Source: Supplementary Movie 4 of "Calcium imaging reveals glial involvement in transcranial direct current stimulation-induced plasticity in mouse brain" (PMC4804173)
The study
The authors apply weak direct current through the skull of mice, image cortical calcium, and test which cells and signalling pathways are involved in the brain's response.

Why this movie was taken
It tests a mouse lacking IP3R2, a receptor for calcium release inside astrocytes. The awake mouse (IP3R2-/-;G7NG817+/-) expresses the calcium sensor G-CaMP7 (brighter when calcium rises) in astrocytes and some excitatory neurons. The cortex is filmed through the skull with a stereo fluorescence microscope. Left: greyscale fluorescence image. Right: pseudocolour panel, probably the relative fluorescence change (ΔF/F); its colour scale is not given. The printed clock runs from -9.90 to 30.00 s, with labels "Spontaneous" then "tDCS"; zero is presumably current onset. The paper's standard stimulus is 0.1 mA, anode over visual cortex, cathode on the neck. Acquired at 10 Hz, replayed at 30 Hz. No scale bar is visible.

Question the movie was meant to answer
In a mouse without IP3R2, does cortical calcium signal differ between the spontaneous period and tDCS, and if so where and when?

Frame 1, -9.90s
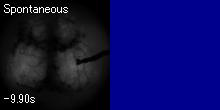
The system is the dorsal cortex of an awake mouse, where astrocytes and some excitatory neurons carry G-CaMP7, so each patch of light pools calcium from many cells of both types. Resting sensor fluorescence outlines the two hemispheres through the skull. The dark midline between them is probably the sagittal suture and venous sinus, while fine dark branches over the tissue fit blood vessels absorbing light. The dark rod ending over one hemisphere is probably the stimulating electrode or its lead.

In normal cortex, noradrenaline and other transmitters act on Gq-coupled receptors of astrocytes, producing IP3, which opens IP3R2 on the endoplasmic reticulum and raises calcium throughout the cell for seconds. Neurons instead take in calcium mainly through voltage-gated and NMDA channels, in faster transients. This mouse lacks IP3R2, so most large astrocytic surges should be missing while neuronal signals should persist. The experiment asks what calcium response, if any, weak current still evokes.

Ten seconds before the presumed onset, the cortex is in its spontaneous state. The ΔF/F panel is uniformly at its floor, so no region exceeds baseline by a displayed amount, although with an unknown scale small fluctuations could be hidden. Uneven resting brightness reflects expression, illumination and skull clarity as well as calcium.

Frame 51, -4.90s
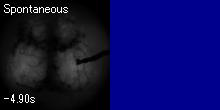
The cortex stays close to its spontaneous baseline through these five seconds. Sensor fluorescence dips by only 1 to 2% in both hemispheres around -6.0 to -5.4 s and recovers by -5.0 s, while the ΔF/F panel stays at its floor, so no calcium surge or spreading wave appears. The shared dip could mean slightly fewer neurons firing, or a little more blood absorbing light, and the panel's floor hides it.

The cortex is unlikely to be silent. In awake mice generally, excitatory neurons fire continually, but their calcium transients are brief and often poorly synchronised, so they probably average into small fluctuations when many cells are pooled through the skull. Large, seconds-long astrocyte surges can accompany arousal or locomotion in normal mice, and they should be mostly absent here without IP3R2. Their absence over this interval cannot yet be credited to the mutation, because a calm normal mouse could also go five seconds without one.

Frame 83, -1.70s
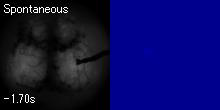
The cortex shows a small spontaneous calcium event and then begins a larger one before any current flows. Sensor fluorescence rises in both hemispheres from about -4.8 s, by roughly 3 to 4% near the midline opposite the rod and 1 to 2% farther back, and fades over about a second. It then dips by 1 to 2% below baseline around -2.5 to -2.2 s. From -1.8 s both hemispheres brighten together, most near the midline, and at -1.70 s the strongest part just lifts the ΔF/F panel off its floor there.

The panel registers only changes of about 6% or more of the displayed brightness, so its single small patch is the peak of a much wider rise. A climb over a few tenths of a second in both hemispheres probably reflects excitatory neurons firing together and admitting calcium through voltage-gated and NMDA channels, which do not need IP3R2. The preceding dip could be a brief lull in that firing. In other awake mice, ongoing cortical activity is likewise largely bilateral and strongest in medial areas (PMC6510533). The brain image does not shift, so movement of the tissue is an unlikely cause.

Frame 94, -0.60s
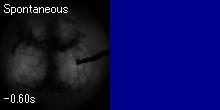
The cortex completes a spontaneous calcium event in both hemispheres before current onset. Sensor fluorescence peaks at about -1.6 s, some 4% above baseline on average and 6 to 7% near the midline opposite the rod, then declines to baseline by about -0.6 s. The ΔF/F panel shows only its summit, a small patch near the midline last visible at -1.50 s.

The event therefore lasts about a second rather than the few tenths of a second its patch suggests. A fast rise, a decay over most of a second and simultaneous involvement of both hemispheres fit a shared burst of excitatory neurons, with pumps and exchangers clearing calcium and G-CaMP7 dimming as calcium unbinds. The sensor's own unbinding may stretch that decay. The surrounding skull does not brighten with the cortex, which argues against a lamp flicker, and extra blood would darken the tissue instead. Astrocytes may add a little, since small IP3R2-independent signals persist in them in other work (PMC12293227). Nothing of the event remains to be mistaken for a tDCS response.

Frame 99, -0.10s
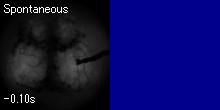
The cortex reaches the end of its spontaneous period at baseline. Sensor fluorescence in both hemispheres has settled to within about half a percent of its average, and the ΔF/F panel is at its floor, so no calcium event is already under way that could carry over into stimulation.

The ten spontaneous seconds were not silent, however: they held one small and one clear event, each about a second long and shared by both hemispheres. That gives a rough expectation of one clear event every ten seconds or so without any current, although two events cannot define a rate. A single similar rise soon after zero would therefore not count as a response. Evidence for one would be a rise locked to onset, a longer one, or a clear increase in frequency. Any such rise would have to come mainly through routes other than IP3R2, probably neuronal calcium entry. A flat response would fit a need for astrocyte IP3R2, although it could not by itself exclude neuronal changes too small or too poorly synchronised to see.

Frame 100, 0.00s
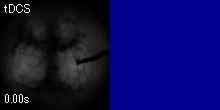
The cortex enters the labelled tDCS period with no visible calcium response in its first frame. Sensor fluorescence changes by less than about 1% in either hemisphere, including around the rod, and the ΔF/F panel stays at its floor.

Current presumably now flows between the electrodes. In other work, fields of this kind shift neuronal membrane potential only slightly, biasing spike timing and transmitter release rather than forcing neurons to fire together. A synchronous calcium jump was therefore not required. One frame covers only about 0.1 s, however, and G-CaMP7 itself takes time to brighten.

The next second matters most. In the study's companion movie of an unanesthetized mouse, presumably with IP3R2, fluorescence begins to rise across both hemispheres within about 0.2 s of onset and reaches a first peak at about 1 s. That early phase is fast for a chain running through noradrenaline, Gq and IP3, so it may include neurons. No movement of the image or onset artefact accompanies the switch here.

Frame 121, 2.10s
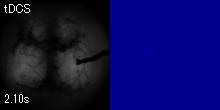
The cortex gives no calcium response to the onset of tDCS. Sensor fluorescence in both hemispheres stays within about 1% of baseline until 1.7 s, whereas in the companion unanesthetized mouse, presumably with IP3R2, both hemispheres have already passed a clear first peak at about 1 s. From 1.8 s this cortex brightens in both hemispheres together, reaching about 4% on average at 2.10 s and 6% near the midline opposite the rod. The ΔF/F panel shows only the top of this rise, as a small patch near the midline at 2.00 and 2.10 s.

The event matches the one before onset in size, speed and distribution, so it need not be caused by current. It probably reflects excitatory neurons firing together and taking in calcium without IP3R2. Tissue beside the rod takes part, rising 3 to 4%, so neurons under the electrode are not excluded from the shared activity. Movement is unlikely, because the brain image stays still, and an IP3R2-driven astrocyte surge would be expected to build for seconds. A delayed response could still come.

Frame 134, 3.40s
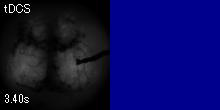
The cortex returns to baseline after its event while the labelled stimulation continues. The ΔF/F patch is gone by 2.20 s, but sensor fluorescence in both hemispheres fades more slowly, from about 4% above baseline at 2.1 s to near zero at 3.0 s, and stays there through 3.40 s.

Steady current should bias neurons for as long as it flows, so a rise that ends within about a second is unlikely to be a direct, sustained effect of the field. Its decay resembles that of the spontaneous event before onset and fits calcium extrusion and sensor unbinding after a shared neuronal burst.

More than three seconds of labelled tDCS have now passed without a sustained calcium rise. In the companion mouse, presumably with IP3R2, fluorescence is still clearly raised throughout this period. That contrast is what losing IP3R2 would predict if astrocyte stores supply the lasting signal, although the two animals may differ in other ways. A later, larger release could still follow, so the remaining seconds matter.

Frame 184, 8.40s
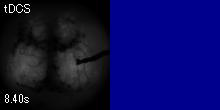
The cortex shows only small calcium fluctuations from 3.40 to 8.40 s of labelled tDCS. Sensor fluorescence dips by about 1% near 3.8 s, rises by about 1% near 5.9 s, and rises by about 2% near 7.6 s, each change lasting under a second and strongest near the midline. None lifts the ΔF/F panel off its floor, and tissue around the rod does not stand apart.

These small rises resemble the weaker event before onset, so they probably reflect modest groups of neurons firing together. Meanwhile the companion mouse, presumably with IP3R2, holds a broad elevation over both hemispheres throughout this period. In other work, astrocytes lacking IP3R2 keep only small, scattered calcium signals while neuronal event rates stay similar (PMC12293227), which is close to the pattern here. The current may still be releasing noradrenaline and activating Gq receptors, because losing IP3R2 blocks the pathway only after IP3 is made, and G-CaMP7 reports none of those earlier steps. A stimulus that failed to engage the pathway in this animal would look the same.

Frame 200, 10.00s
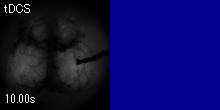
The cortex stays at baseline from 8.40 to 10.00 s of labelled tDCS. Sensor fluorescence in both hemispheres varies by only a few tenths of a percent, and the ΔF/F panel stays at its floor.

Stimulation has now lasted about as long as the spontaneous period, and the two look alike. Each held one clear event of about 4%, shared by both hemispheres and lasting about a second, plus smaller fluctuations. That similarity weakens any link between the events and the current, and suggests that ordinary network activity continues under the field.

Calcium also shows no gradual build-up, so if the field is slightly depolarising neurons, their extra calcium entry is probably small enough for pumps and exchangers to balance, or too scattered to show in the pooled signal. Astrocytes without IP3R2 may still take in calcium locally through their plasma membrane, but any such signals in their fine processes would probably be too small to register here.

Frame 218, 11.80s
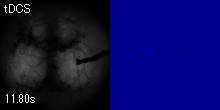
Cortex in both hemispheres begins a larger calcium rise nearly 12 s into labelled tDCS, about a second after a smaller one. Sensor fluorescence first climbs about 2.5% at 10.5 to 10.6 s, too little to lift the ΔF/F panel, and fades by 11.5 s. It turns up again at 11.7 s and reaches about 4% at 11.80 s. The panel then shows the strongest part, near the midline opposite the rod and extending sideways, with a doubtful speck at the mirror position.

Most of the climb takes about 0.1 s and occurs on both sides, which fits excitatory neurons firing together and admitting calcium without IP3R2. Such paired activity could be coupled through the corpus callosum or driven by shared input. Blood-volume changes are usually slower, and the brain image does not shift.

Similar events before onset and the long delay argue against a direct effect of current. Whether the rise fades within a second or builds for several will help separate a neuronal burst from residual astrocyte signalling.

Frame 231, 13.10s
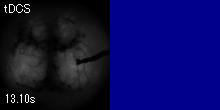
The cortex completes a calcium event in both hemispheres and returns to baseline while tDCS continues. Sensor fluorescence reaches about 5% above baseline on average at 11.9 to 12.0 s, then decays to near zero by 12.9 s. The ΔF/F patches, near the midline on both sides and farther sideways opposite the rod, are strongest at 11.9 to 12.0 s and gone by 12.20 s, so the panel catches only the first 0.4 s of an event lasting about a second.

Both hemispheres rise almost together, including tissue beside the rod, which fits excitatory neurons in paired areas firing together, probably through callosal links or common thalamic input. The decay fits calcium extrusion and sensor unbinding. Surrounding skull does not brighten with the cortex and the image stays still, so lamp flicker or movement is unlikely.

The event did not build beyond its first few tenths of a second, unlike the broad elevations lasting many seconds in the companion mouse, presumably with IP3R2. It therefore suggests that neuronal activity persists without IP3R2, rather than a delayed astrocyte response to current.

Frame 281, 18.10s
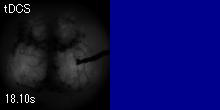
The cortex produces another clear calcium event in both hemispheres, about 15 s into labelled tDCS. Sensor fluorescence steps up between 15.1 and 15.3 s, holds about 3.5 to 4% above baseline until 16.2 s, and is back near zero by 17.1 s. Rises of 5% or more near the midline do not lift the ΔF/F panel, which stays at its floor throughout. Before and after the event, from 13.1 to 15.0 s and from 17.2 to 18.1 s, the cortex is quiet.

The fast, simultaneous onset fits excitatory networks in both hemispheres firing together, but the plateau lasts longer than in the earlier events. Neurons may have fired repeatedly rather than in one burst, as could happen if the animal whisked or moved. Residual IP3R2-independent astrocyte calcium could also prolong the signal, since pooled fluorescence cannot separate the cell types.

Even so, the event ends within two seconds and is not followed by a surge. In the companion mouse, presumably with IP3R2, a much larger elevation is building over both hemispheres at this stage of stimulation. Losing IP3R2 would explain its absence here.

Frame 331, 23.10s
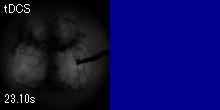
The cortex shows no surge from 18.10 to 23.10 s of labelled tDCS. From about 19 s, sensor fluorescence sits roughly 1% above baseline over most of both hemispheres, with no distinct event, and the ΔF/F panel stays at its floor. In the companion mouse, presumably with IP3R2, this is when fluorescence reaches its largest peak, near 20 s, across the whole dorsal cortex.

The slight elevation is near the limit of what the greyscale image can show. If real, it could reflect somewhat more scattered neuronal firing or weak IP3R2-independent astrocyte calcium, while a small fall in blood volume would also brighten the tissue. It does not grow near the rod.

A panel resting at its floor could hide a fall in calcium, but the fluorescence image shows no dimming, so there is no sign of a large drop in resting calcium or of a blood-volume increase strong enough to darken the tissue. There is also no slow bright wave crossing the cortex, which argues against current-induced spreading depolarisation. Any Gq signalling the field evokes in astrocytes remains invisible without IP3R2.

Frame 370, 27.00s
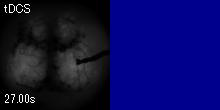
The cortex stays slightly above its baseline from 23.10 to 26 s of labelled tDCS, then begins to climb. Sensor fluorescence remains about 1% up over most of both hemispheres, reaches nearly 2% by 26.7 s and almost 3% at 27.00 s, still too little to lift the ΔF/F panel. The late climb probably means that neurons in both hemispheres are starting to fire together more, as before the sharp rise near 12 s.

Several-percent events number one in the ten spontaneous seconds and three in 27 s of stimulation so far, so they give no hint that the current makes networks burst more often. If those events are neuronal, the field probably leaves their timing largely to ongoing brain activity.

The small plateau is the only candidate for slow recruitment, in which weak depolarisation or accumulating transmitter gradually brings more cells toward threshold. At about 1% it could equally be a slow shift in arousal or blood volume. It remains compatible with astrocytes receiving Gq signals that they cannot turn into large calcium release without IP3R2.

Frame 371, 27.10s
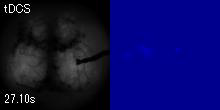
Cortex in both hemispheres begins another calcium event, about 27 s into labelled tDCS. Between 27.00 and 27.10 s sensor fluorescence doubles its elevation, from under 3% to nearly 6% above baseline on average, and the ΔF/F panel lifts near the midline opposite the rod, more weakly farther to the side, and near the mirror position across the midline. The brightening extends well beyond these patches, because the panel hides changes below about 6%.

This resembles the bilateral event near 12 s, so the same networks may be engaging again. Widely separated sites rise within one 0.1 s step, which fits excitatory neurons linked by fast axons or driven together. Astrocyte calcium waves, which in other work travel at tens of micrometres per second, could not link these sites so quickly. A blood-volume change would usually be slower, and the brain image does not shift.

Clear events came at about one per ten seconds before onset, and this is the fourth in 27 s of stimulation, so the current still need not be the trigger. Only persistence would suggest more than another short burst.

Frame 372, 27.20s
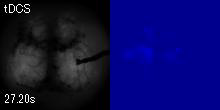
Calcium keeps rising in both hemispheres, and more cortex joins the event. Within 0.1 s, sensor fluorescence climbs to about 7% above baseline on average, 9% near the midline opposite the rod and about 6% beside the rod, the highest level in the movie so far. The ΔF/F patches strengthen near the midline and farther to the side opposite the rod, while a wider patch appears in the other hemisphere and another beyond the dark band in the first, probably in frontal cortex.

Separate regions rising together, rather than one front advancing, fits excitatory networks joined by callosal and long-range cortical axons, or driven by shared thalamic or arousal input. Calcium could enter these neurons without IP3R2. The patches mark only the strongest parts of a rise that covers most of the visible cortex in both hemispheres, so their borders should not be read as the borders of active tissue.

The event is larger than the one near 12 s, but most of its climb took about 0.2 s. It does not yet resemble an astrocyte surge, and its late timing does not tie it to the current.

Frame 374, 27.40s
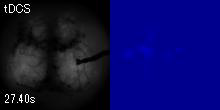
The calcium event peaks and begins to fade about 0.3 s after its sharp rise. Sensor fluorescence averages just over 7% above baseline at 27.2 to 27.3 s and about 6% at 27.40 s. The ΔF/F patches near the midline, in probable frontal cortex and across the midline all dim by 27.40 s, and the lateral one, strongest at 27.30 s, dims too.

Such an early peak fits excitatory neurons that fired together briefly: voltage-gated and NMDA channels close as firing stops, then pumps and exchangers remove calcium while G-CaMP7 dims more slowly. Cortex near the midline fades first, while posterior cortex on both sides stays close to its maximum. Neurons there may fire slightly later or longer, or their signal may come from a mix of cells and depths that decays more slowly.

Wider recruitment has therefore not turned into a building, seconds-long surge, as might be expected if astrocytes with IP3R2 had joined in. The continuing current has not kept the rise growing.

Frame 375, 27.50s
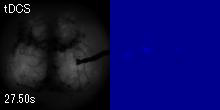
Calcium begins a gradual decline across both hemispheres about 0.4 s after the sharp rise, as the participating cells probably stop firing and clear what they admitted. The ΔF/F panel seems to empty quickly: by 27.50 s the frontal and opposite-hemisphere patches are almost at the floor, and those opposite the rod are dimmer and smaller. Sensor fluorescence falls much less and still averages nearly 6% above baseline, about four-fifths of its peak.

The patches shrink because the signal is sinking through the panel's floor, so they overstate the speed of calcium clearance. Each site fades in place, with no front moving into neighbouring cortex, which fits local calcium extrusion and sensor unbinding after a shared neuronal burst. On the rod side, posterior cortex now holds a larger elevation than cortex near the midline, so the panel's last bright patch need not mark the longest-lasting activity.

A fall beginning this early, with the stimulation label still on, shows no sign of a seconds-long astrocyte surge.

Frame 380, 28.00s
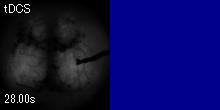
The cortex lets its calcium event decay while tDCS continues, but has not quite returned to rest. The ΔF/F patches near the midline are faint at 27.70 s and gone by 27.80 s, whereas sensor fluorescence falls smoothly from about 6% above baseline at 27.5 s to just over 2% at 28.00 s in both hemispheres. The mirror-site patch looks a little stronger at 27.60 s, but fluorescence there keeps falling, so no second burst occurred.

The last patches lie near the midline, yet posterior cortex on the rod side stays brighter than the medial site there. Medial cortex therefore rises most but does not clearly outlast the rest. A strong medial response could reflect shared input or callosal coupling, as ongoing activity in other awake mice is most bilateral near the midline (PMC6510533).

At about 1 s so far, the event is longer than its 0.7 s in the panel but far shorter than the broad elevations of the companion mouse, presumably with IP3R2. Presumed neuronal activity thus rose and declined without recruiting a visible astrocyte surge. An astrocyte response to this event could still be delayed, and only two seconds remain to reveal it.

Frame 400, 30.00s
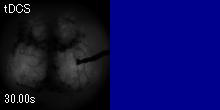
The cortex ends 30 s of labelled tDCS at baseline, with no delayed astrocyte surge after the event near 27 s. Sensor fluorescence in both hemispheres is near zero change by 28.5 s and stays within about 1% to 30.00 s, and the ΔF/F panel is at its floor. The slight elevation that preceded the event has also gone. That leaves about 2.7 s after the event's peak, so a slower follow-up is not excluded.

Across the movie, spontaneous and stimulated cortex differ little. Both hemispheres shared one clear event in ten seconds before onset and four in 30 s during tDCS, each about one to two seconds long, with smaller ones in both periods. None was sustained or locked to onset. Excitatory neurons probably produced them through calcium entry that does not need IP3R2. The companion mouse, presumably with IP3R2, instead brightens within 0.2 s and surges broadly for many seconds. The missing surge fits a need for astrocyte IP3R2, with noradrenaline and Gq signalling perhaps still active upstream, but one mouse of each kind cannot prove that the mutation removed it.

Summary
In normal cortex, noradrenaline acting on astrocyte Gq receptors produces IP3, which opens IP3R2 and releases stored calcium for seconds. This mouse lacks IP3R2, while its excitatory neurons can still admit calcium through voltage-gated and NMDA channels. G-CaMP7 pools both cell types, so cell identity is inferred from timing.

The cortex is active throughout, but only in short events. The ΔF/F panel shows just their peaks, because it hides changes below about 6% of displayed brightness; the fluorescence image shows them fully. Clear events of about 4 to 7%, shared by both hemispheres and lasting one to two seconds, peak at about -1.6 s before onset and at 2.1, 12.0, 15.7 and 27.3 s during tDCS. Smaller ones peak at -4.6, 7.6 and 10.6 s. The 15.7 s event never reaches the panel. Nothing changes at 0 s, and no broad surge lasting many seconds appears by 30.00 s. The brain image does not shift and the surrounding skull does not brighten with the events, so they are probably synchronised neuronal bursts.

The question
Largely answered for this mouse: the spontaneous period and tDCS hardly differ. No onset-locked or large sustained rise occurs in either hemisphere, including beside the rod. Clear events number one in 10 s before onset and four in 30 s during tDCS; with the smaller ones, two against six, the same rate. Only a slight elevation of about 1%, from about 19 s until the 27 s event, has no spontaneous counterpart, and it is near the measuring limit.

The study's companion movie of an unanesthetized mouse, presumably with IP3R2, differs sharply. Both hemispheres brighten from about 0.2 s, reach a first peak near 1 s and a much larger one near 20 s, and remain raised at 30 s. The same laboratory reports immediate cortical calcium rises with tDCS in other mice of this sensor line (PMC6751370). The contrast fits a need for IP3R2. Single animals and unknown display scales prevent proof and a direct comparison of sizes.

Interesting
First, brief bilateral events persist, strongest near the midline. They could be ordinary ongoing activity of excitatory networks, which is most bilateral in medial areas in other awake mice (PMC6510533) and continues at similar neuronal event rates without IP3R2 (PMC12293227). Confidence is good that the signal is physiological, moderate that it is neuronal. Neuron-specific imaging with blood-volume correction and whisking records would test this.

Second, the fast early phase is missing too. In the companion mouse the rise starts within about 0.2 s, fast for noradrenaline and IP3 acting in sequence. Either astrocytes respond faster than expected, or that phase includes neurons or a startle that this mouse did not show. Confidence is low. Separate neuronal and astrocyte sensors in both genotypes, with sham onsets, would tell.

Third, the slight elevation from about 19 s coincides with the companion mouse's largest surge. It could be a remnant of the response through IP3R2-independent routes, or a slow drift in arousal or blood volume. Confidence is low. Averaging many trials with and without current would test it.

